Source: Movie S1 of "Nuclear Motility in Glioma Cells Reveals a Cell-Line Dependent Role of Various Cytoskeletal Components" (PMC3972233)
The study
The authors grow rat C6 and human U87 glioma cells on micro-printed strips of adhesive protein, film them for many hours, track the nucleus and the cell, and test drugs against microtubules, actin, myosin II and dynein.

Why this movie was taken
It is part of the basic description of the assay, comparing the two kinds of surface. Cells are C6 rat glioma; no drug is mentioned. Left panel: surface coated all over with fibronectin-fibrinogen. Right panel: the same coating printed as separate rectangles, 200 µm long and 5 µm wide, with the area between them treated to block attachment. Transmitted light (the methods describe phase contrast, 10x objective); no fluorescent marker is shown. The methods give one image every 5 min; the printed clock runs from 0 to 14 hr. Scale bar 100 µm.

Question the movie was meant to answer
What are the shape and motility of C6 cells on each surface over time, including any movement of the nucleus where it can be seen?

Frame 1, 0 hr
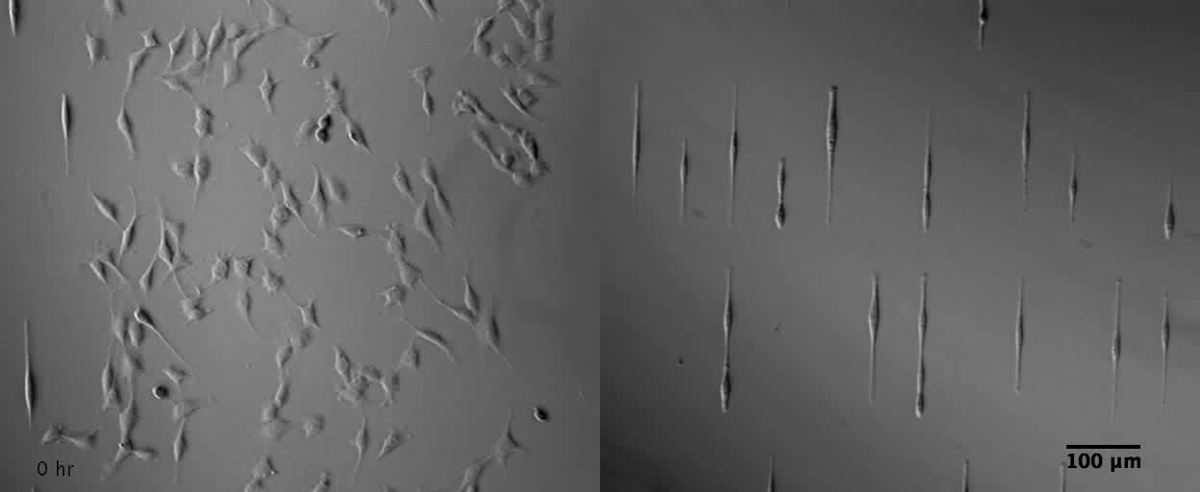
C6 glioma cells crawl by gripping fibronectin and fibrinogen through integrins, pushing out actin-driven protrusions and retracting the rear by actomyosin contraction. In other migrating cells, microtubules with dynein, and actin with myosin II, also position the nucleus, the bulkiest cargo the cell must move. The experiment asks how adhesion geometry shapes this behaviour: an open coating lets a cell protrude in any direction, while a 5 µm strip leaves only one axis and stops at 200 µm.

At time zero the cells are already attached and the two geometries have produced different shapes. On the open coating they are mixed: many are polygonal with several short, spiky protrusions, others are spindles with one or two long tails, and many touch in loose chains. A few are rounded and weakly spread; the round doublet could be a division or dying cells, which one frame cannot settle.

On the strips nearly every cell is a thin spindle, often 100 µm or longer, with fine processes on either side of a swollen body. That swelling probably holds the nucleus, which is unlabelled. It sits mid-cell in some and near one end in others, so nuclear position already varies. Strips with two swellings probably carry two cells. Motility cannot yet be judged.

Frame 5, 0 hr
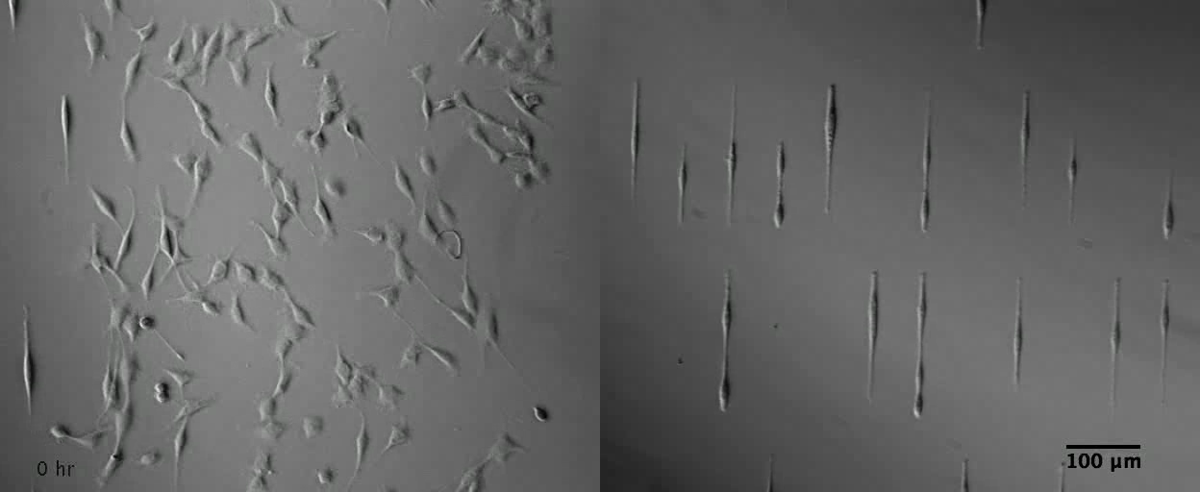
On the open coating, the C6 cells are constantly rebuilding their protrusions. A spiky polygonal cell narrows into a smooth spindle, and a compact pair stretches out and links with its neighbour. Actin growth at some edges and retraction at others probably drives this, with little net travel so far.

Some of the rounded cells appear to be dividing. The dark doublet left open earlier separates and its two halves begin to flatten and reattach, which favours new daughters over dying cells. Another round cell becomes two-lobed, as expected in cytokinesis, though no chromosomes are visible to confirm it.

On the strips, presumed nuclei are already on the move. In two cells the swelling shifts about 25 µm along the strip within these 20 min, more than 1 µm/min, and in several others by 10-20 µm, some upward and some downward. One of the fastest belongs to the upper of two strip mates, whose tip and swelling advance together while its lower mate stays put. Another cell shortens its thin tail. The nucleus therefore travels with or behind the tip from the start, and neighbouring cells share no direction.

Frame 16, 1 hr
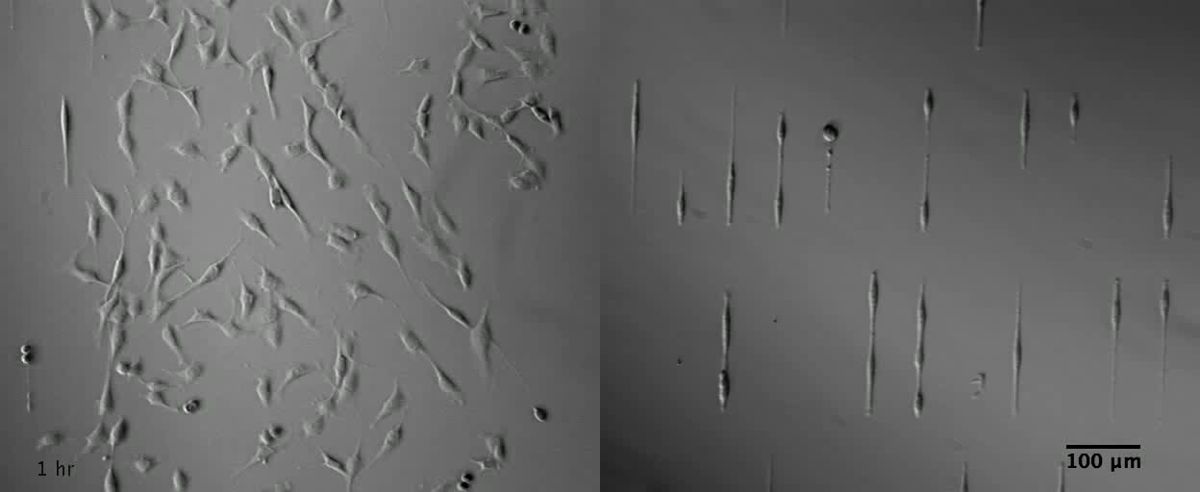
C6 cells are dividing on both surfaces. On one strip the two swollen spindles rounded up almost together, each became two-lobed, and the products are already re-spreading along the same line. This confirms two cells there, now probably four, and the near-synchrony suggests they were sisters. Another strip cell has rounded and left beaded threads along its former length, probably adhesive retraction fibres that mark the axis for re-spreading. On the open coating, several cells round, split and flatten within a few images. One rounded cell stays unspread without dividing, so it may be arrested or dying.

Presumed nuclei keep travelling along the strips, and far. One strip cell carries its swelling roughly 75 µm toward one end in about an hour while its trailing process disappears. On a shared strip, one swelling travels a similar distance to the strip end, away from its neighbour. Actomyosin retraction of the rear could drive this, and dynein pulling on microtubules could contribute, but the movie cannot distinguish them.

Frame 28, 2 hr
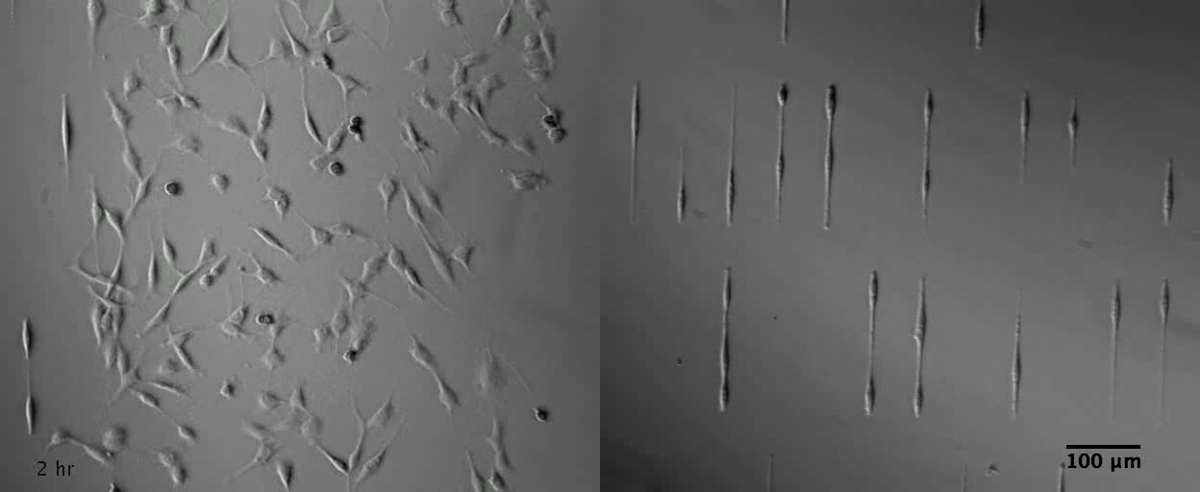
C6 cells keep cycling through division on both surfaces, and on the strips they regain their elongated shape quickly. The rounded cell with beaded threads becomes two-lobed within about 10 min, and its products re-spread along those threads to cover nearly the whole strip by the end of the interval. A second strip cell rounds, splits and elongates again in about half an hour. At the outer edge of the open panel, a divided pair re-spreads as two spindles in line with the thread its mother left; that cell is as straight and strip-bound as the printed ones and is probably on a strip itself. Re-spreading along the old axis fits retraction fibres acting as an adhesion memory, but the printed edge alone could align these daughters. Another rounded cell on the open coating remains unspread and undivided.

Presumed nuclei also move along spread strip cells. On two shared strips, the lower swelling travels roughly 45-50 µm toward its partner while a thin process stays behind, still reaching near the strip end. The lone nucleus that ran up its strip last hour stops some 30 µm short of the end, turns round and is already about 30 µm back. The nucleus can therefore advance before the rear detaches and can reverse, which suits internal pulling or pushing but does not identify the motor.

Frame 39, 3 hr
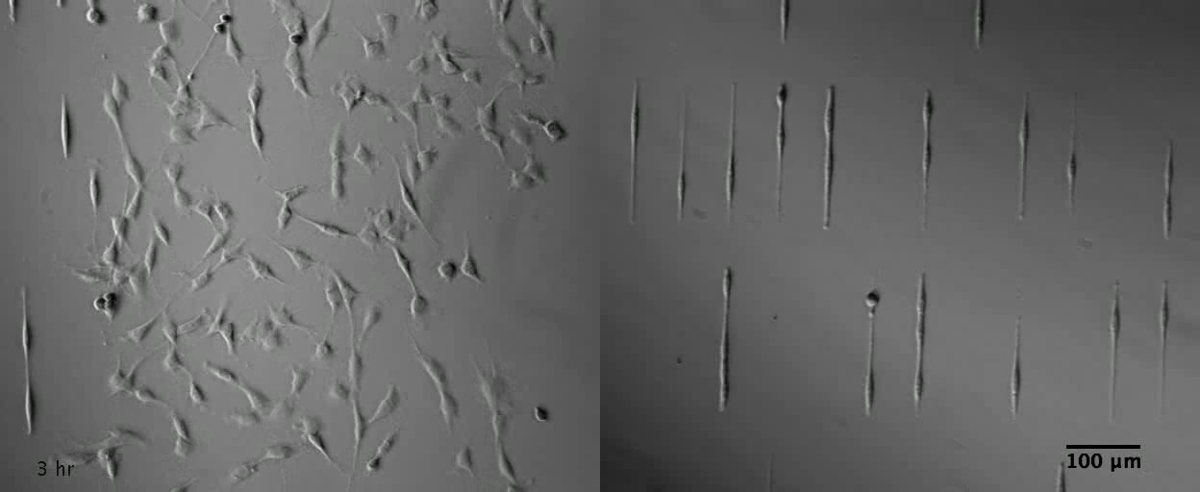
On the strips, C6 cells separate two steps of migration: the tip advances first, and the presumed nucleus follows. In the short spindle whose nucleus has just turned round, the process on the new leading side lengthens by roughly 50 µm and the swelling travels about 60 µm after it, steadily across the interval, while a thin rear process still holds the starting end. Another cell extends a fine process about as far, but its swelling shifts only about 20 µm, so protrusion alone does not move the nucleus promptly. The steady advance with the rear still attached supports internal transport, whether by microtubules and dynein or by actomyosin.

Division continues. On a shared strip, the upper cell rounds within about 10 min while its partner stays spread, so strip mates need not enter mitosis together. On the open coating, one round cell cleaves and its daughters flatten within about 10 min, then elongate end to end. Elsewhere, cells make and break contacts without a common direction. The persistently round cell is still unspread and undivided, which makes normal mitosis less likely.

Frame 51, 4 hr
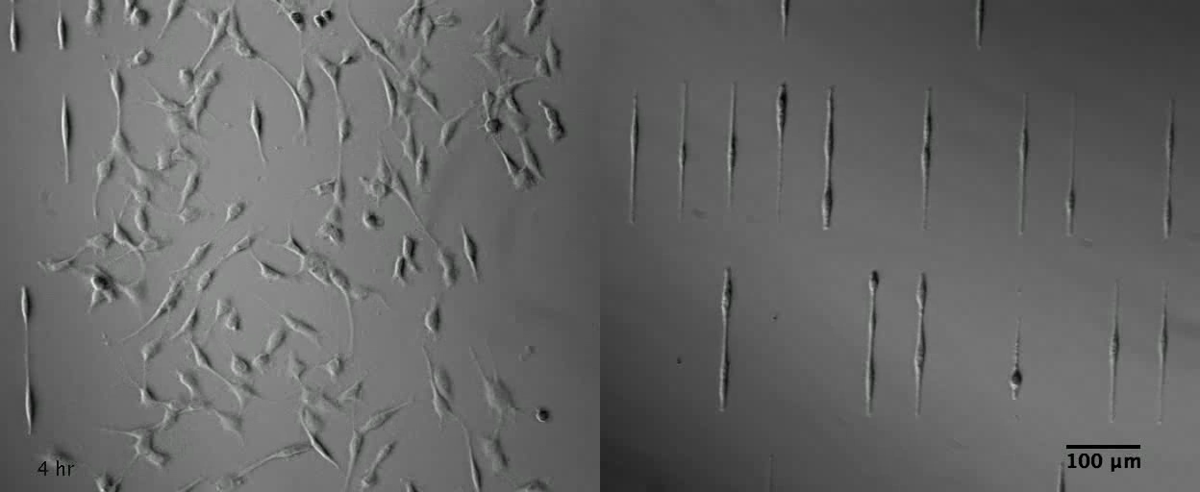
On the strips, C6 cells reposition their presumed nuclei while staying stretched along the adhesive. One swelling continues its downward sweep by roughly 45 µm as its leading process lengthens by about 35 µm to the strip end, and a thin rear process stays behind. Two others travel about 40-45 µm the opposite way, from near one end toward mid-cell, in cells still spanning almost the whole strip. These support the idea of internal transport, because the cells' ends change less than the nucleus moves, and show that nuclear travel can recentre as well as polarise a cell.

The rounded strip cell cleaved and its daughters elongated within a few images, while its spread partner did not round. Another spindle then rounded abruptly, leaving beaded threads, probably entering mitosis.

On the open coating, a newly rounded cell becomes two-lobed and starts flattening. Elsewhere, two linked spindles pull apart, their thin connection disappearing as one crawls away and the other hardly shifts. The persistently round cell remains unchanged.

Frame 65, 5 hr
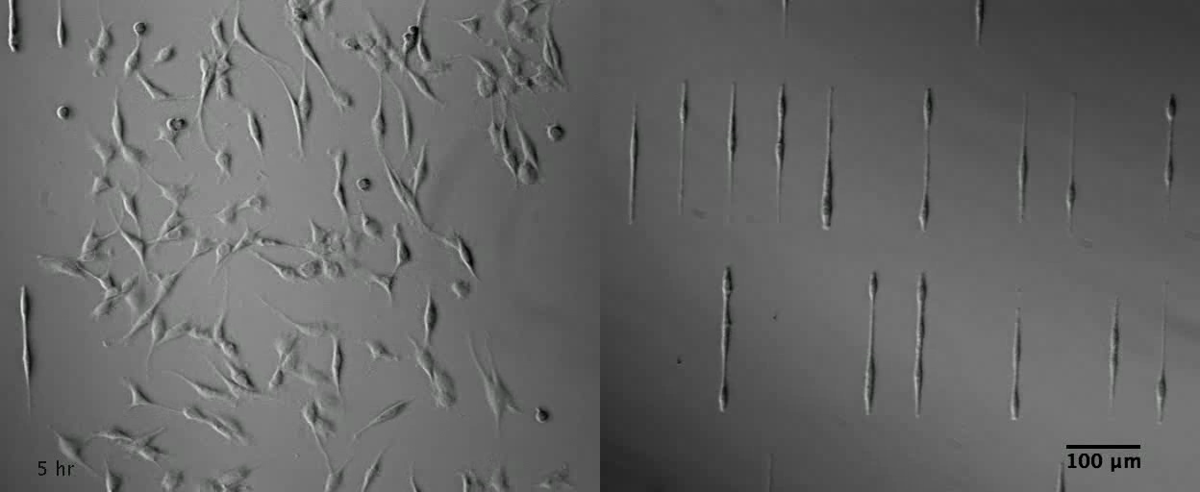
C6 cells on the strips keep moving their presumed nuclei while their processes stay attached. One swelling travels about 60 µm to near a strip end, and another about as far the opposite way, in cells that still span most of their strips, while a third, having reached its lower limit, turns back upward. Nuclei are thus sweeping to and fro rather than drifting one way. This fits internal transport, without identifying the motor. On a shared strip, one swelling moves roughly 75 µm to the far end while its partner stays near the other, so strip mates can separate. Elsewhere a swelling at one end resolves into two, with no rounding seen: two mates that had packed together there move apart again.

The rounded strip cell cleaves, then elongates over most of its strip. Another rounds, leaving beaded threads, becomes two-lobed along the strip about 15 min later and is re-spreading by the end.

On the open coating, a long link between two cells breaks and the lower one tightens into a spindle, probably by actomyosin recoil. Several spread cells round up, probably entering mitosis, as does a spindle on what looks like a printed strip at the panel's outer edge; one earlier round cell flattens without visible cleavage, so rounding alone does not prove division. The persistently round cell is unchanged.

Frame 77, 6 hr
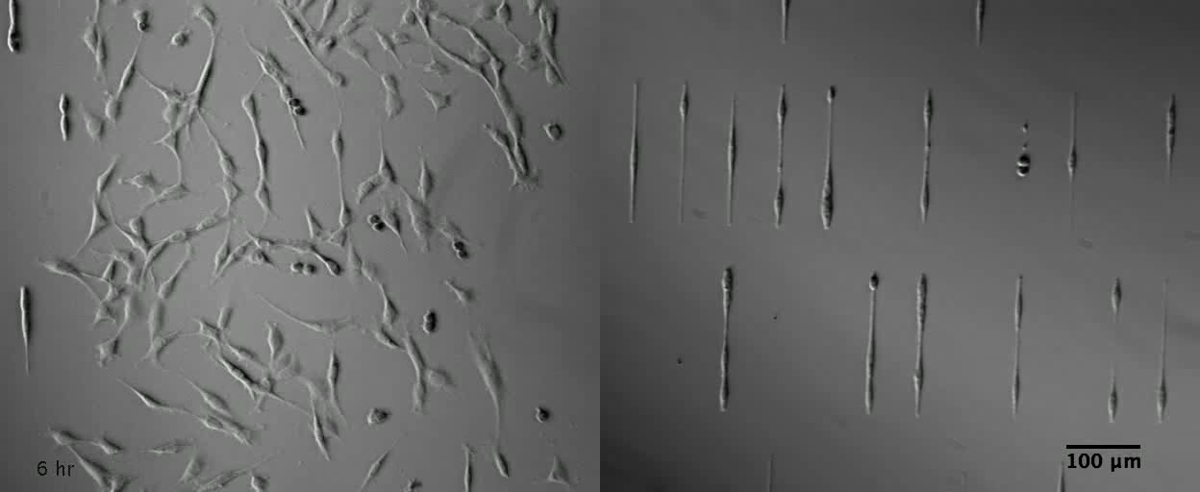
C6 cells divide in a burst this hour, and several daughter pairs line up with the mother's former long axis. On one strip a spread spindle rounds within about 10 min, leaving beaded threads, and is two-lobed along the strip about 10 min later. On what is probably a printed strip at the outer edge of the open panel, a rounded cell becomes two-lobed along its old axis and re-spreads. On the open coating at least five rounded cells become two-lobed. One, a spindle before rounding, splits roughly along the process it lay on. In other cells, retraction fibres orient the mitotic spindle, which probably explains this alignment, though spindles are not visible here. Two other round cells stay unspread without clear cleavage.

Presumed nuclei keep travelling along spread strip cells. One moves steadily about 45 µm while a faint rear process stays attached, again suggesting internal transport. On a shared strip, one swelling withdraws about 70 µm from its partner. Two strips that each seemed to hold one swelling now show bodies roughly 145 µm apart, with no rounding in this interval; in both, a cell divided earlier, so these are daughters parting to opposite strip ends. Apparent single cells can be overlapping pairs, and some swelling movements may mislead.

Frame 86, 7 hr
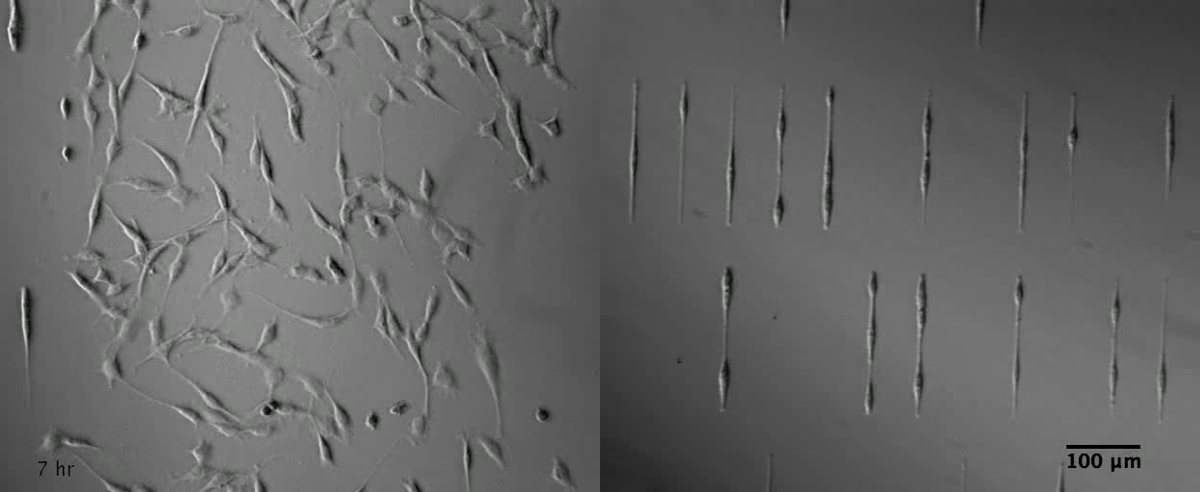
C6 cells carry on from last hour's divisions by re-spreading, quickest along existing adhesive tracks. The two-lobed strip cell elongates within a few images, and its products span nearly the whole strip by the end. A compact cell on a shared strip also re-spreads, but no cleavage was visible, so its outcome is open. The daughters at the outer edge of the open panel do the reverse: they shorten into two compact bodies within one image and come to lie about 70 µm apart on the same line, so early re-spreading can be undone.

On the open coating, a spindle rounds within one image, becomes two-lobed about 10 min later along its former axis, then starts flattening. Another rounds, leaving a thread, but its lobes lie obliquely across its old axis. Retraction fibres therefore probably bias division orientation without dictating it here. The persistently round cell is unchanged.

Presumed nuclei keep moving at their earlier pace. In this 45 min one swelling travels about 35 µm toward a strip end while thin processes persist on both sides, another goes about 30 µm the opposite way, and two strip mates draw closer together, so neighbours can converge as well as separate.

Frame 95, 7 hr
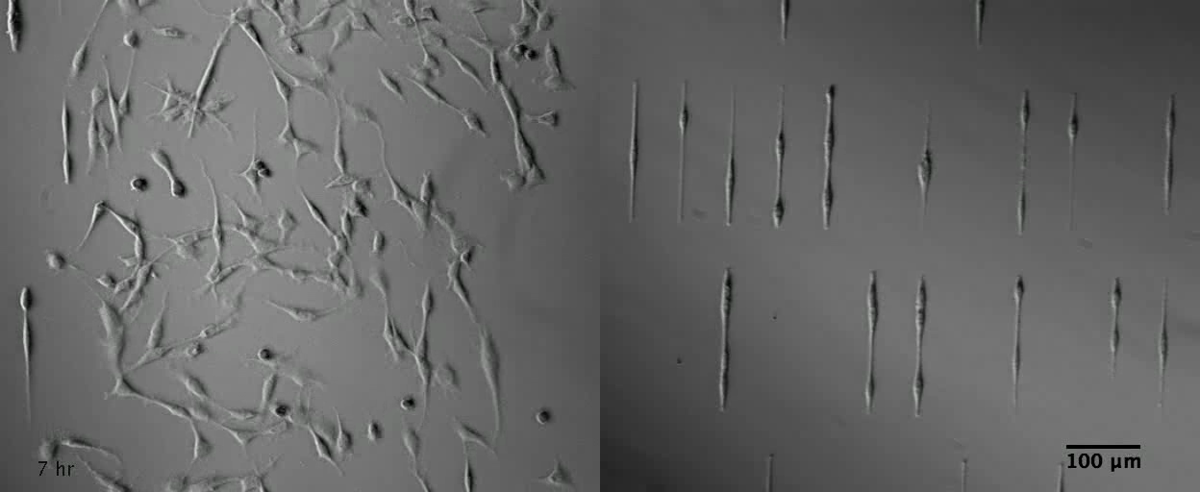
C6 cells continue dividing and repositioning, and rounding stays local to individual cells. On the open coating, one of two spindles lying side by side rounds and is two-lobed about 10-15 min later, while its neighbour remains spread. A contacting pair separates as one member rounds; the other contracts into a dumbbell with a thick neck, which shape alone does not establish as cytokinesis. At the panel's outer edge, probably on a printed strip, the two compact daughters elongate again along one line. The persistently round cell is unchanged.

On one strip, both mates' swellings and the lower cell end shift the same way, the upper swelling by about 20 µm and the lower swelling and cell end each by about 50 µm. Here, rear retraction accompanies presumed nuclear movement, so actomyosin contraction could contribute more than where the rear stayed attached. A lone cell's swelling rises about 45 µm. On another strip, last hour's daughters, which had re-spread as one long spindle, separate until their swellings lie about 130 µm apart. Elsewhere, two bodies merge into one compact swelling, probably piling together, so a single swelling is an unreliable cell count.

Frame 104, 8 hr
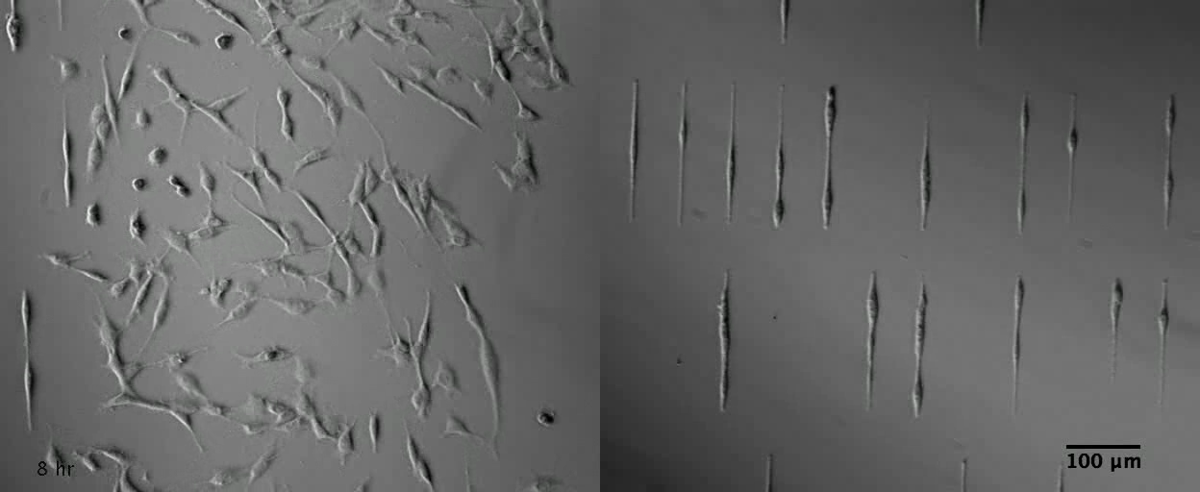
C6 cells settle one open question on the open coating: the thick-necked dumbbell was probably two touching cells, not one in cytokinesis. Its lower half rounds and detaches from the upper half, then becomes two-lobed by itself, while the upper half shrinks into a small, weakly spread cell. Nearby, a bent spindle contracts within one or two images and a rounded cell in its place becomes two-lobed. Another compact doublet flattens into two spindles beside a surviving thin process, as re-spreading daughters would. The persistently round cell stays undivided; its outline turns irregular just after a drifting particle reaches it, so attached debris is likelier than cleavage.

On the strips no cell rounds, yet presumed nuclei still move. One swelling, just turned back from its upper limit, shifts about 20 µm toward mid-cell, and another rises about 40 µm, both with their processes still out, again favouring internal transport. On a shared strip, the lower swelling travels about 50 µm to join its partner, leaving a thin process behind. Elsewhere, a compact swelling lengthens into a smooth spindle as its cell or cells spread.

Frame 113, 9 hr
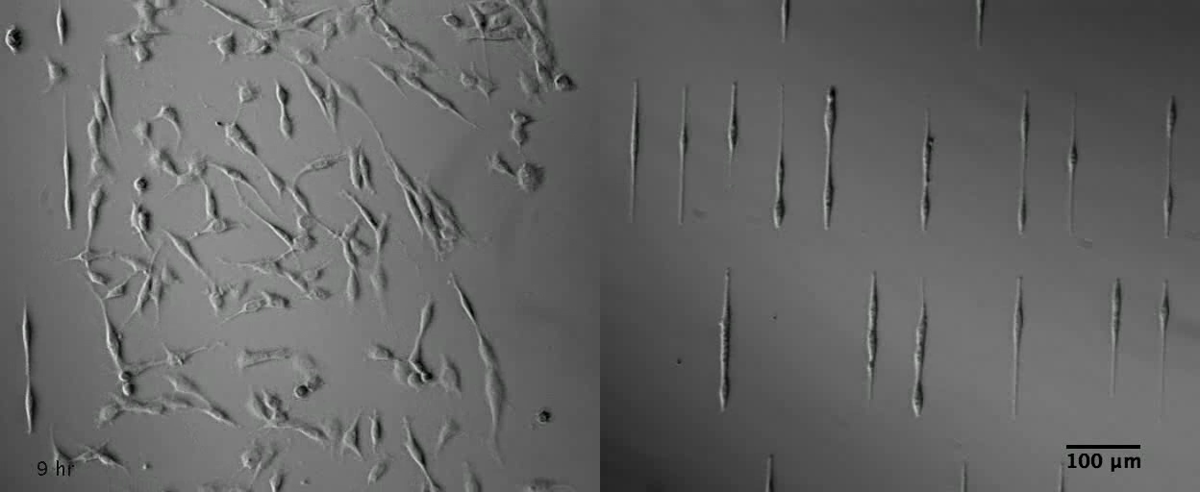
On one strip, a C6 cell releases its rear late and quickly. Its presumed nucleus has already moved about 15-20 µm toward the anchored upper end when the trailing process lets go; within about 15 min that process withdraws by roughly 75 µm, and the swelling travels another 35 µm or so. Actomyosin contraction probably drives the retraction and could also push the nucleus, so this case favours purely internal transport less than those with the rear attached, although the movement began before release. In another cell the swelling and leading tip advance together by 20-25 µm. No strip cell rounds.

On the open coating, a branched contact between cells thins and snaps. One cell shortens away, carrying a dark speck from the junction, which suggests the link was under tension. Nearby, a compact doublet flattens and a compact cell lengthens into a tailed spindle reaching about 90 µm, while two other unspread cells barely change. At a lower junction, a cell rounds within about 10 min and is two-lobed by the end, as expected of division; two more round up without visible cleavage yet.

